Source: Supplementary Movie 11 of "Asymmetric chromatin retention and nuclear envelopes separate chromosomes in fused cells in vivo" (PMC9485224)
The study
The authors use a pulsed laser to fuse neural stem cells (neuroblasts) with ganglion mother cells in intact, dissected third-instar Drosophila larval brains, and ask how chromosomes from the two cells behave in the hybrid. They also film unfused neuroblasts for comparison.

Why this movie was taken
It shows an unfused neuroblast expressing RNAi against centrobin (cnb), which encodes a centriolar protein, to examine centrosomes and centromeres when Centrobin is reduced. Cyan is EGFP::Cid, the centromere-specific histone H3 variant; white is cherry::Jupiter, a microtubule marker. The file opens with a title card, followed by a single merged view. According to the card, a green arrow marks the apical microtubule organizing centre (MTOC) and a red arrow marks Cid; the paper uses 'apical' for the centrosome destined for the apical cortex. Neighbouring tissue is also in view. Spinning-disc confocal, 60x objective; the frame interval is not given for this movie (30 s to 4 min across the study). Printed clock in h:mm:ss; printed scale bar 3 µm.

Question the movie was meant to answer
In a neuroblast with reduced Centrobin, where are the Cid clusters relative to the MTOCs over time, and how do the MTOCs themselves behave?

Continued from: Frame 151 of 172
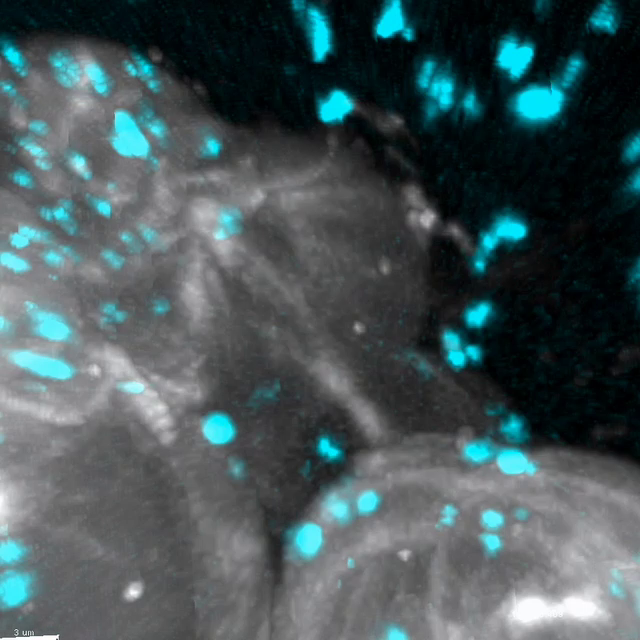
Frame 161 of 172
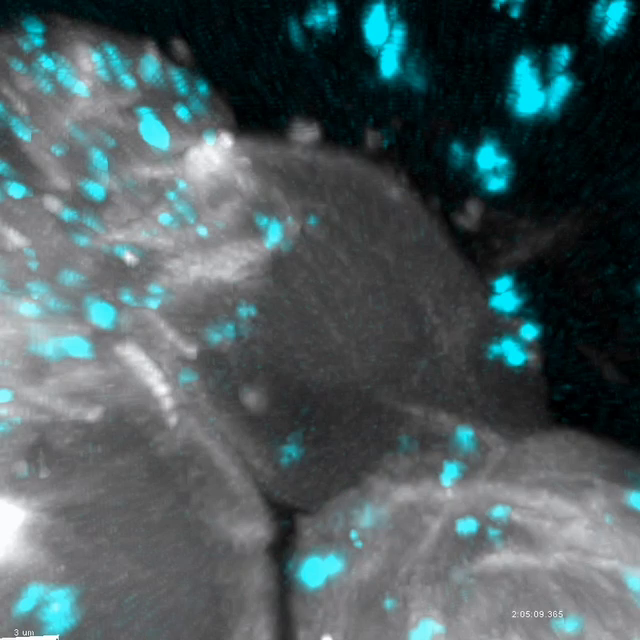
The neuroblast leaves mitosis with an active apical MTOC beside its centromeres, then the pairing loosens as it enters interphase. About three minutes in, the long strand is gone and a compact, bright Jupiter aster sits at the apical pole, with a small fan of Cid spots 2.5 to 3 µm from it on the side facing the cell interior. This repeats almost exactly how the movie opened, roughly 76 minutes earlier, so the cell has completed about one full cycle. At the same time the step in the outer margin still separates a small basal lobe holding a Cid cluster, probably the new ganglion mother cell.

By six minutes the aster is a larger, more diffuse patch near the tissue-side margin, and the nearest Cid groups lie about 7 µm away in a loose arc; by nearly twelve minutes the gap is about 5 µm. A centrosome shedding material after mitosis would do this, and low Centrobin would let it go further, but part of the patch could belong to adjacent tissue. A short Jupiter rod, probably the midbody, remains near the division site at six minutes and is later only a thin strand. The outer margin then smooths into a dome as the cells settle together; completed cytokinesis is not shown.

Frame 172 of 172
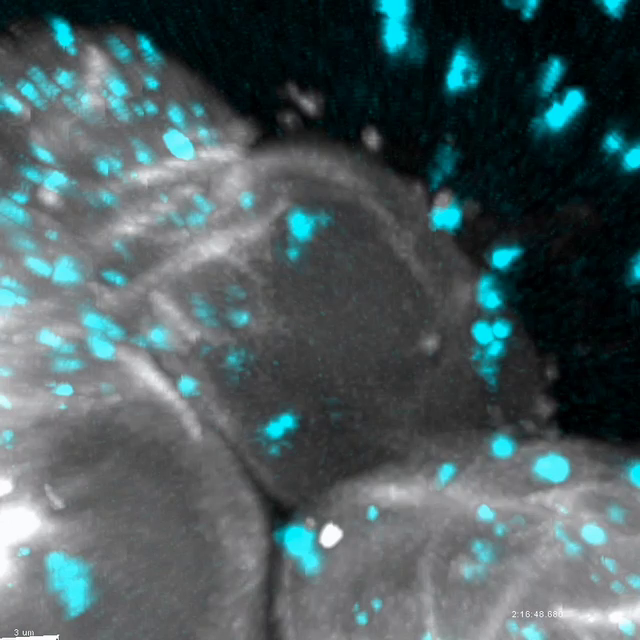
The neuroblast settles into interphase over the last twelve minutes, and its post-mitotic apical aster is lost rather than maintained. The Jupiter patch near the tissue-side margin shrinks to a small spot within three minutes and then disappears, so for a second time in this movie the MTOC fades soon after division, as expected when a daughter centrosome lacks Centrobin. Jupiter instead forms curved strands beneath the outer surface and a thick band on the tissue side, around a clearer Jupiter-poor region that is probably the re-formed nucleus. Microtubules may be regrowing diffusely as a cage, although part of the band could belong to adjacent cells.

The centromeres that anaphase left on the tissue side shift only about 2 µm and end at that edge of the nucleus, beside the tip of the band but with no focus there. They have not yet moved around the nucleus, so post-anaphase position can persist for a while without an aster. Another Cid group farther off was already separate while this cell was in metaphase, so it belongs to a different cell.

A neighbouring cell keeps an intense aster, so strong MTOCs remain detectable. An off-plane centrosome and unknown knockdown strength leave the link to Centrobin unproven.

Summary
A larval neuroblast renews itself by asymmetric division. In other work, Centrobin on the daughter centriole sustains its apical interphase aster, and without it both centrosomes fall inactive in interphase (PMC10074082). Here, under *cnb* RNAi, the movie covers about one cell cycle. At about 0:40 the cell had probably just divided: an arrowed aster lay under 3 µm from the Cid clusters, and a midbody-like rod pointed into a small basal lobe. The aster drifted away, dispersed and was gone from view by 0:52. With no compact aster beside them, the Cid clusters stayed loosely grouped and shifted around the nucleus to its far side by about 1:18, probably as the nucleus turned. From about 1:30 two asters brightened together, separated from about 9 to 12 µm, and by 1:39 sat nearly opposite each other. A bipolar spindle formed by about 1:45. By about 1:53 a central-spindle rod, a furrow and Cid beside the apical pole marked division, although sister separation was not caught. At 1:56 a compact aster again sat beside the Cid; by 2:14 it was gone.

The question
Centromere clusters and MTOCs are paired just after mitosis but are not held together. They start 2.5 to 3 µm apart (frames 33, 154), separate (54, 56, 156), and the clusters then move without any visible aster (66 to 88). Before mitosis one aster travels past the Cid row, coming within about 3 µm (139). The apical MTOC fades after both divisions (54 to 61, 154 to 168), both MTOCs become strong together before mitosis (108 to 139), and both serve as poles (146). The study's unfused wild-type neuroblasts differ: one keeps its Cid cluster on the apical side of the nucleus for nearly half an hour after division, and another holds a single apical aster well before its spindle forms. The comparison favours a Centrobin effect, but it rests on single cells, focus changes and uncertain cluster identity, with knockdown strength unknown.

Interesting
First, the Cid clusters moved around the nucleus as a loose group (frames 66 to 88). Envelope-anchored centromeres in a turning nucleus would explain this, and a missing aster could permit it. Confidence is moderate. Labelled lamin or nuclear pores, full z-stacks and both markers in control neuroblasts would test it.

Second, one centrosome moved about 6 µm around the nucleus in roughly three minutes, shortly before the spindle appeared (137 to 139). Late centrosome separation may compensate for the missing interphase asymmetry. I am fairly sure of the movement, unsure of its cause. Tracking labelled mother and daughter centrioles, and inhibiting kinesin-5 or dynein, would help.

Third, the loss of the aster repeats after two successive divisions, each time from the same starting arrangement. Anaphase alone may therefore set the initial pairing, with Centrobin needed to keep it. A neighbouring cell that divides at about 0:58 still has an aster beside its Cid minutes later (74), so it may retain more Centrobin or simply be at an earlier stage. Confidence is low to moderate; a Centrobin label and a pericentriolar marker through mitotic exit would decide.

